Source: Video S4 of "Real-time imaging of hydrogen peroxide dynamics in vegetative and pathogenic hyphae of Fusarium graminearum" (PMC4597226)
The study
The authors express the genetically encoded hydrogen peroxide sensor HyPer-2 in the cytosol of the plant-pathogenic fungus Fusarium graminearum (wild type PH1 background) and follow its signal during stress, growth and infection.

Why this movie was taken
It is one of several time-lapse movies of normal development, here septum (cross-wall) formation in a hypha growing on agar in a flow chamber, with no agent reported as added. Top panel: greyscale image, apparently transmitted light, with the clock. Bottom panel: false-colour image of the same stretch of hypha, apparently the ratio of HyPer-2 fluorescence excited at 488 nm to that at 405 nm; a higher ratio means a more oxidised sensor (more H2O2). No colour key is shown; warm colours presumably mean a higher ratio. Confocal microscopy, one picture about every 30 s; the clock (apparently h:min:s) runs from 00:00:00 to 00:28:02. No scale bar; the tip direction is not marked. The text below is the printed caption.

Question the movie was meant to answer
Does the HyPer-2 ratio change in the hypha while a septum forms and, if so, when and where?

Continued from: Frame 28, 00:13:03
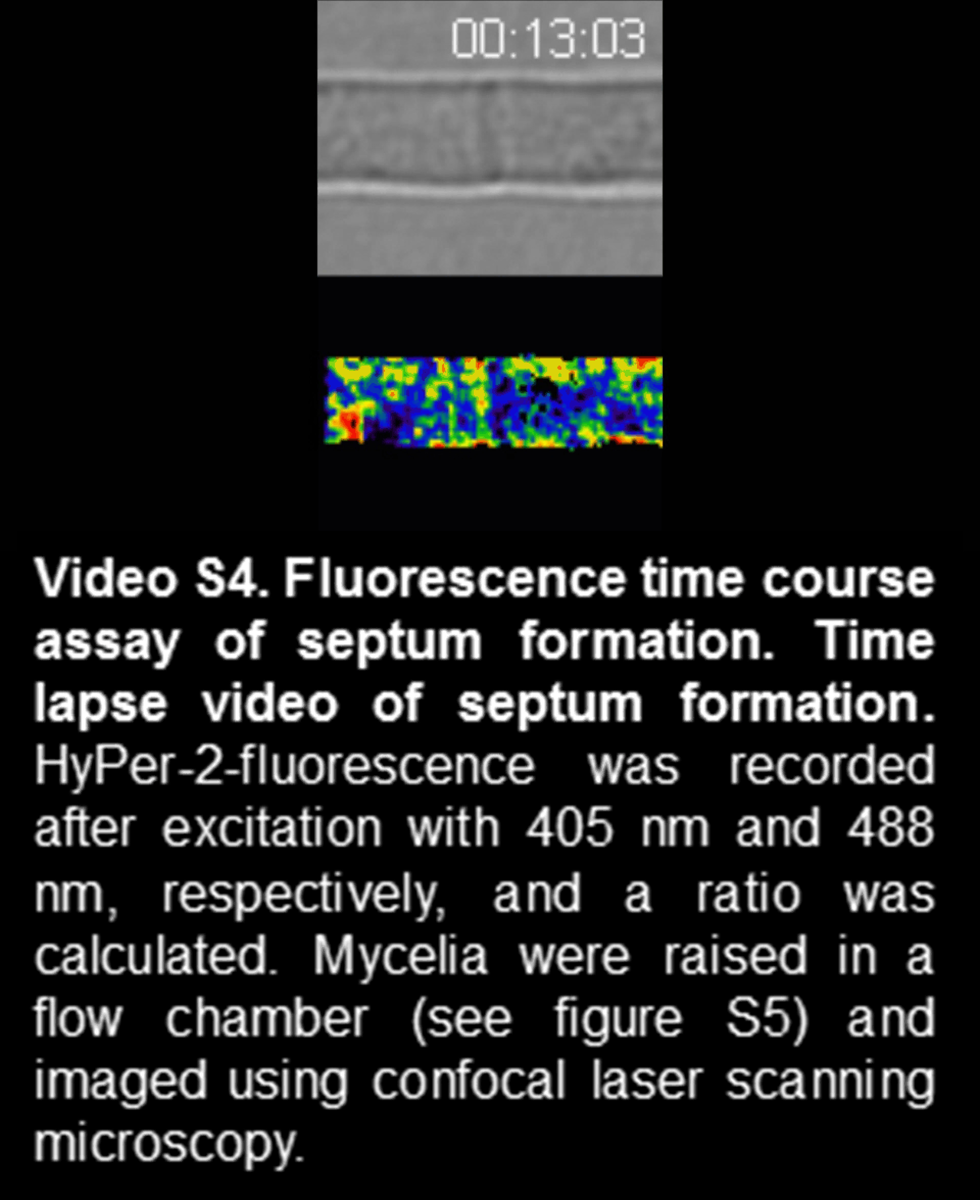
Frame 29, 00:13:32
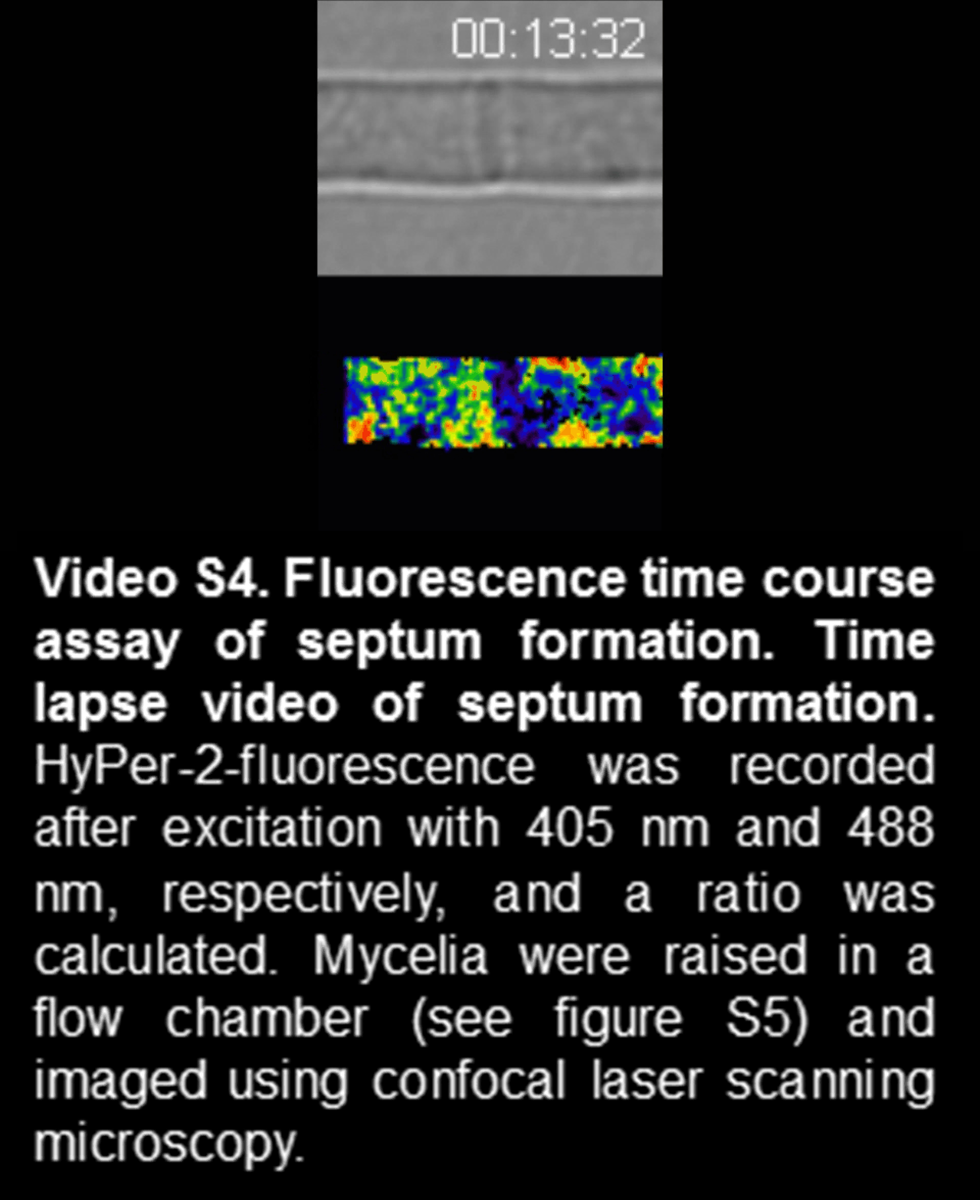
The hypha's young septum stays anchored, and its full outline is clearer: a dark core flanked by two bright lines, nearly from wall to wall. A flat wall plate with membrane on both faces would look like this, but so would slightly defocused wall, so I cannot call it thickening or pore closure.

HyPer-2 now steps more sharply at the septum. A nearly wall-to-wall, low-ratio strip, about a quarter of a hyphal width deep, lies against its clump-side face, while ratios opposite have risen. The step has persisted since 00:12:34, which strengthens restricted exchange. Yet high ratios at both side walls just beyond the strip, with signal gaps between them, still argue against a uniformly reduced compartment. Slight misalignment of the excitation images could also sharpen the paired high and low edges, as the ratio panel's framing shifted again.

At the cortex, a compact dark granule now sits further from the septum than the loosened clump, so organelles there are still moving or regrouping.

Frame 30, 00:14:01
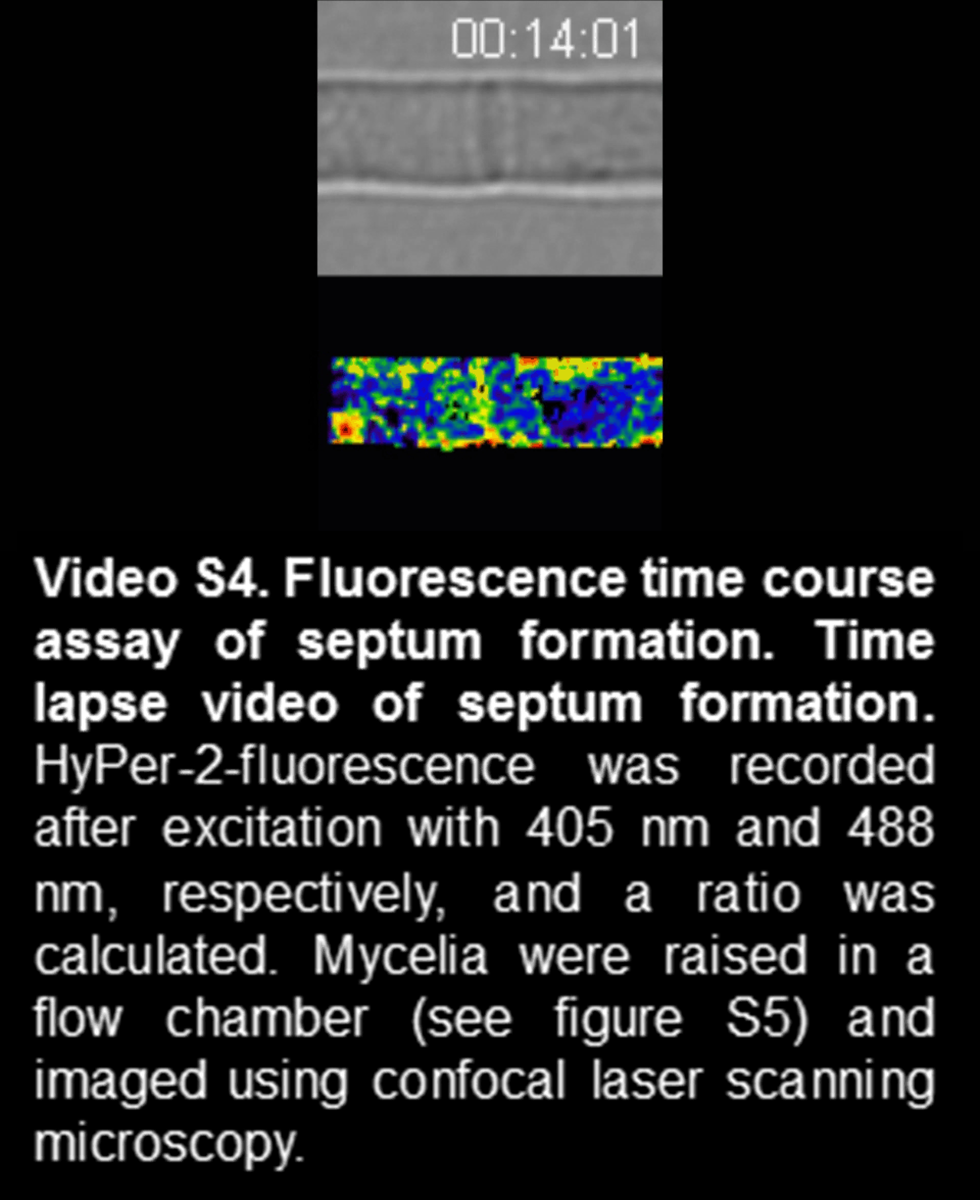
The hypha is keeping its septum anchored, with the dark core and two flanking bright lines unchanged in place or slightly stronger, but the broad HyPer-2 difference across it is much weaker in this image. The low-ratio strip against the clump-side face has risen to low-to-intermediate values within 30 s, while ratios opposite have fallen. Renewed mixing through an open pore could level the two sides this way. However, single images scattered almost as much before any septum existed, and the ratio panel's framing shifted again, so one weak image cannot show that a barrier opened. Lasting closure also remains unproven.

A thin, broken high-ratio line is still present at the septum, where one stood at 00:12:34 and 00:13:03. Its return at the same place makes random noise unlikely, but does not separate local oxidation or pH from an edge effect at the sensor-free wall. Further along the clump side, a low-ratio area with dropouts persists in the hyphal interior, as an organelle excluding cytosolic sensor could produce.

The compact cortical granule has spread along the wall, slightly toward the septum, so organelles there continue to regroup.

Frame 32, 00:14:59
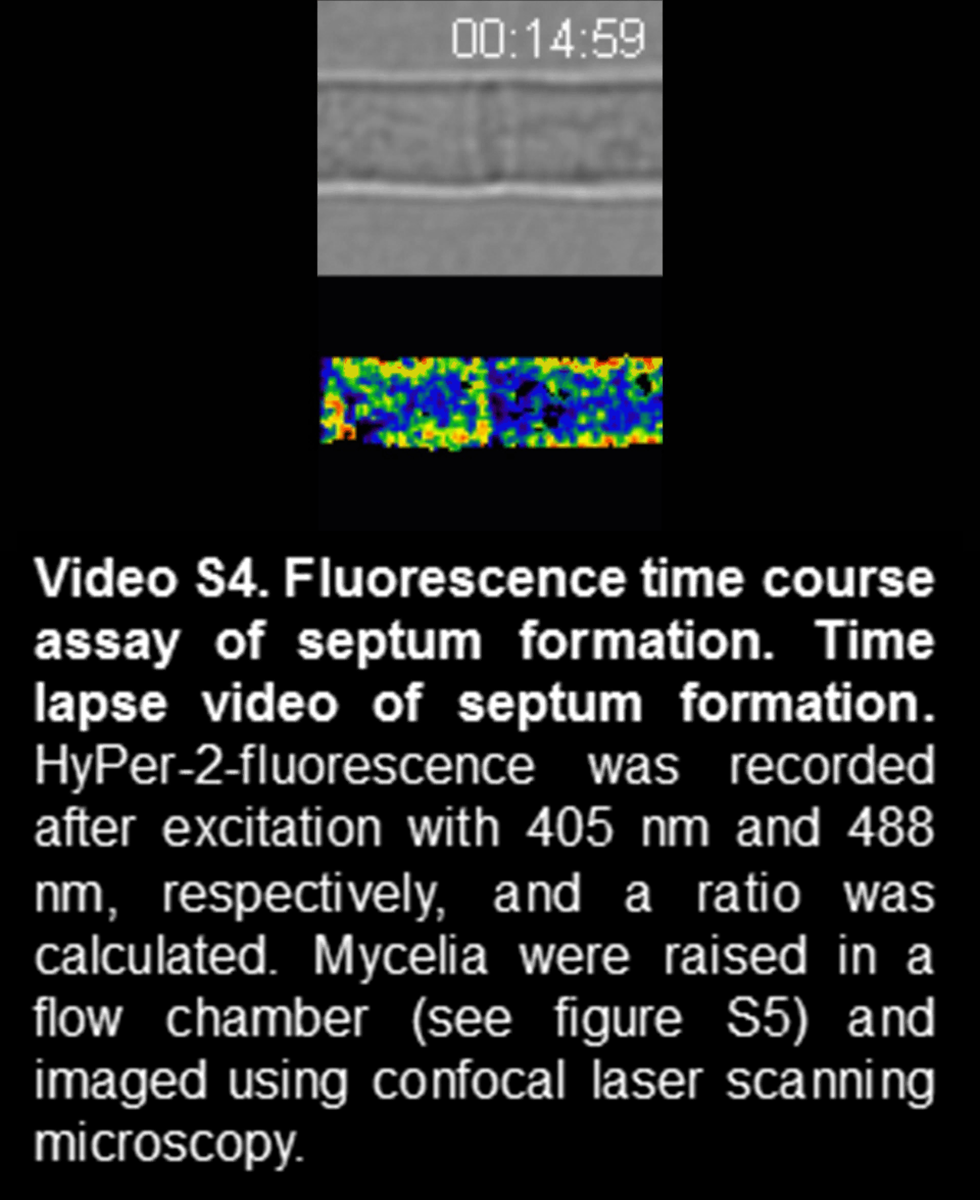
The hypha keeps its young septum anchored, and HyPer-2 marks it plainly on both faces. The thin high-ratio line seen at 00:14:01 sharpened nearly from wall to wall by 00:14:30 and persists, though more broken. On the clump side, ratios beside it fell again and still form a low strip. This pairing has now lasted through about two and a half minutes of images, from 00:12:34, so it is a lasting feature of this septum.

Local peroxide or a pH rise beside the new membrane could produce it. But slightly misaligned excitation images would create the same high-then-low pairing wherever wall excludes sensor, and the panel's framing shifted as it sharpened. Restricted exchange also remains possible, since the broad step keeps the same polarity; its size in any one image is too noisy to show a pore opening and closing.

Another high-ratio patch has persisted near the far end across the septum, well away from it, so not every lasting signal is septum-linked. Dropouts on the clump side now lie closer to the septum, perhaps because organelles have moved or because ratios there reach the bottom of the display.

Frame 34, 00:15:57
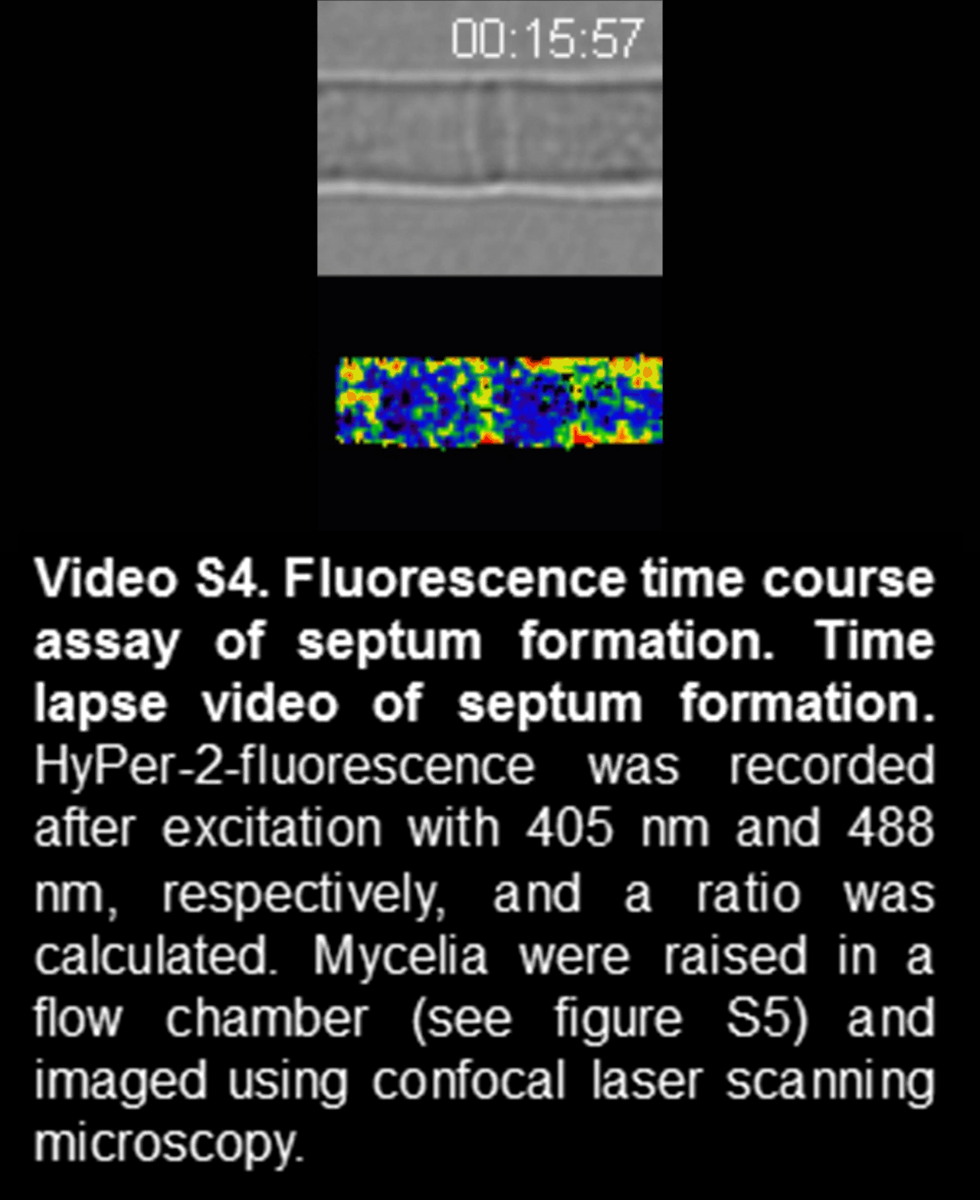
The hypha's young septum stays anchored, with its two flanking bright lines now continuous and evenly defined and its contrast still rising slowly. The side walls keep the same contrast, which makes a focus change less likely and favours a maturing wall plate, although pore closure remains unproven.

HyPer-2 has kept its high ratios on one side of the septum for nearly two minutes. They spread into a wider zone at 00:15:28, then drew back by 00:15:57 to a narrow but broken line, still bordered by low ratios on the clump side. A moderate local rise in peroxide or pH remains possible. The line sits slightly further toward the clump side now that the ratio panel's framing has shifted strongly, which is what an imperfect match between the two excitation images would do. The low zone on the clump side also persists, but ratios rise again within about a hyphal width, again arguing against one uniformly reduced, sealed compartment.

At the cortex, a compact granule at 00:15:28 coincided with a marginal dropout. By 00:15:57 both had faded and high ratios lay nearby. This modestly revives the idea that organelles there exclude sensor, and warns that their movements can mimic redox changes.

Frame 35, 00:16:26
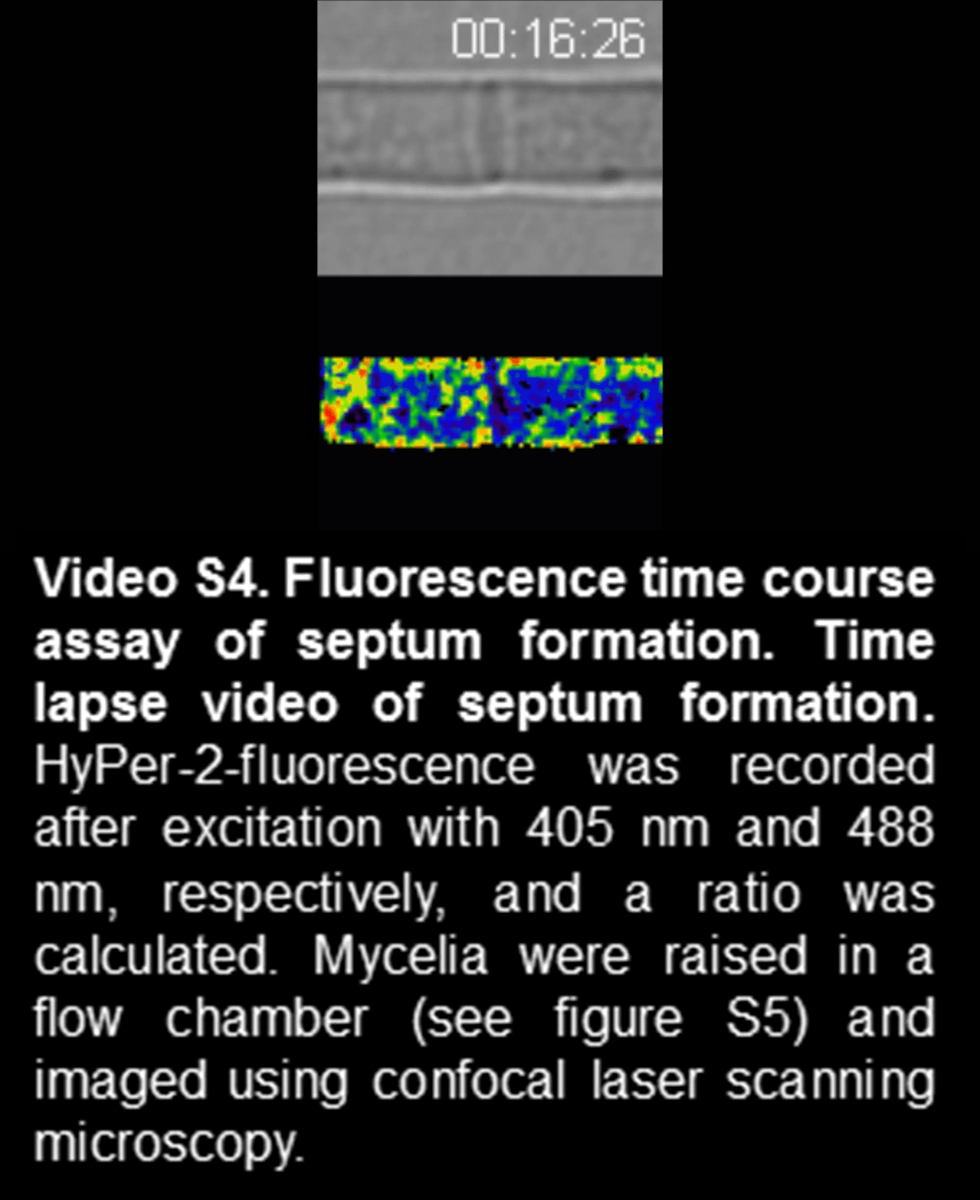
The hypha's young septum stays anchored, its two bright flanks slightly softer but unmoved, so nothing in this interval shows wall being added or a pore closing.

HyPer-2 now marks the septum most strongly with its lowest ratios. A narrow, nearly wall-to-wall strip lies just beside it on the clump side. The high-ratio line opposite is weaker and more broken than 30 s ago but has not gone, and scattered high patches lie mostly near the walls. The line and strip belong together: they sit on opposite halves of the septum, as an edge artefact would where new wall and membrane exclude cytosolic sensor and the two excitation images do not match exactly. A local peroxide or pH rise is not excluded, but is not needed to explain the pair. The broader difference across the septum is modest here, with low and intermediate ratios mixed on both sides.

At the cortex, a compact dark granule has reappeared beside the wall and coincides with a marginal dropout, as one did at 00:15:28. The same kind of granule had no matching dropout at 00:12:05 and 00:12:34, so the idea that these organelles displace sensor remains unproven.

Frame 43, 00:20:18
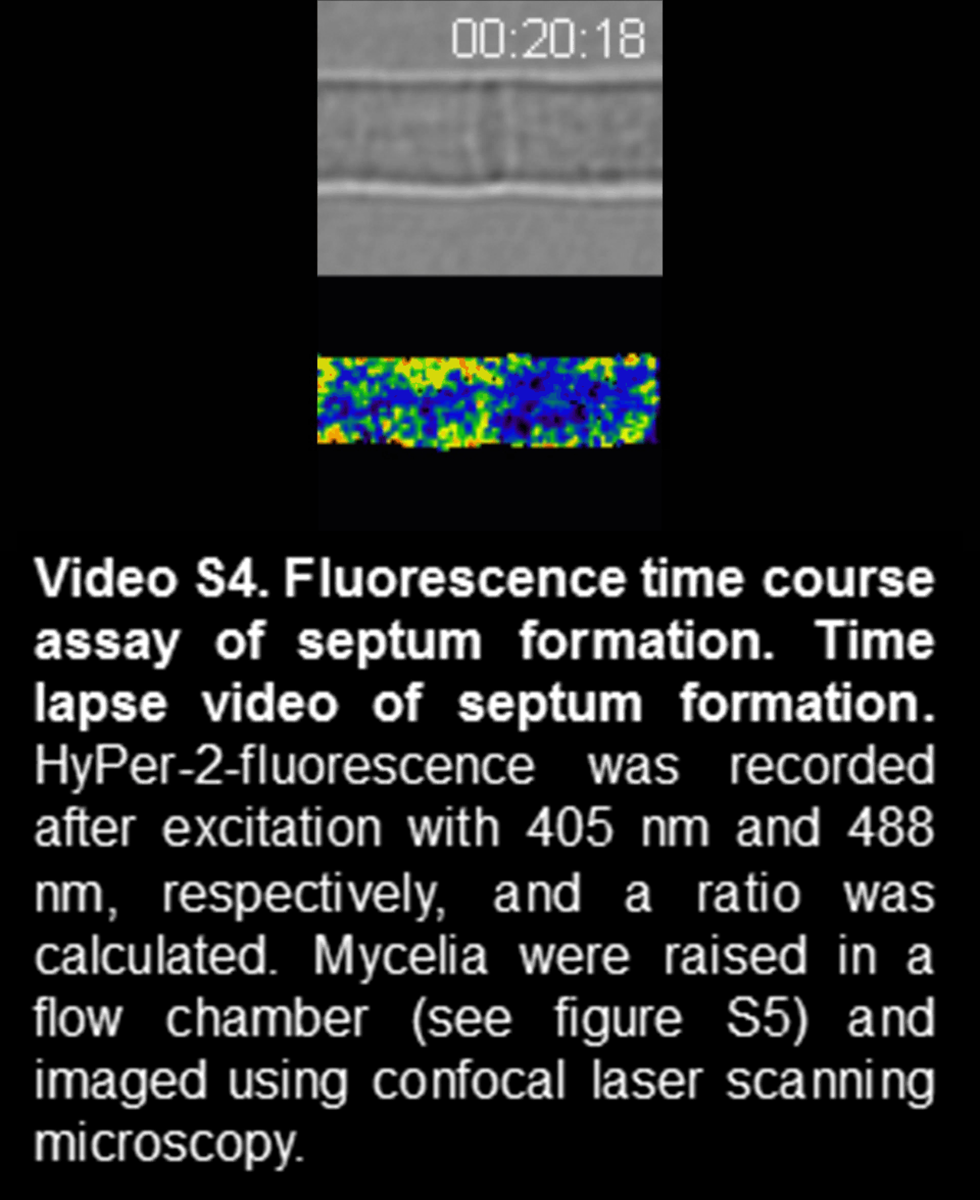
The hypha's septum remains anchored at the bend, its dark core and bright flanks essentially unchanged for nearly four minutes. Visible assembly has paused or slowed, although slow wall thickening or pore closure would be hard to see here.

HyPer-2 keeps the clump side lower on average, but the size of the step varies from image to image. It was sharp at 00:16:55, absent at 00:18:22, and strong again by 00:19:49. Swings of this size also occurred between the same two regions before the septum formed, so they do not require a pore that opens and closes. A steady, modest difference seen through noise fits as well.

The thin high-ratio line at the septum persists through most of this interval, weaker at 00:18:22 and 00:19:20 and clear at 00:19:49 and 00:20:18. It is strongest when the ratio panel is framed one way, which supports misaligned excitation images as part of its origin, but it keeps the same polarity under the opposite framing. The broad low zone is too wide for such misalignment. Restricted exchange could explain it, but so could sensor-excluding organelles: dropouts gathered beside the septum from 00:18:51 and have now shrunk.

The cortical granule has gone from the side wall, probably carried away or out of focus.

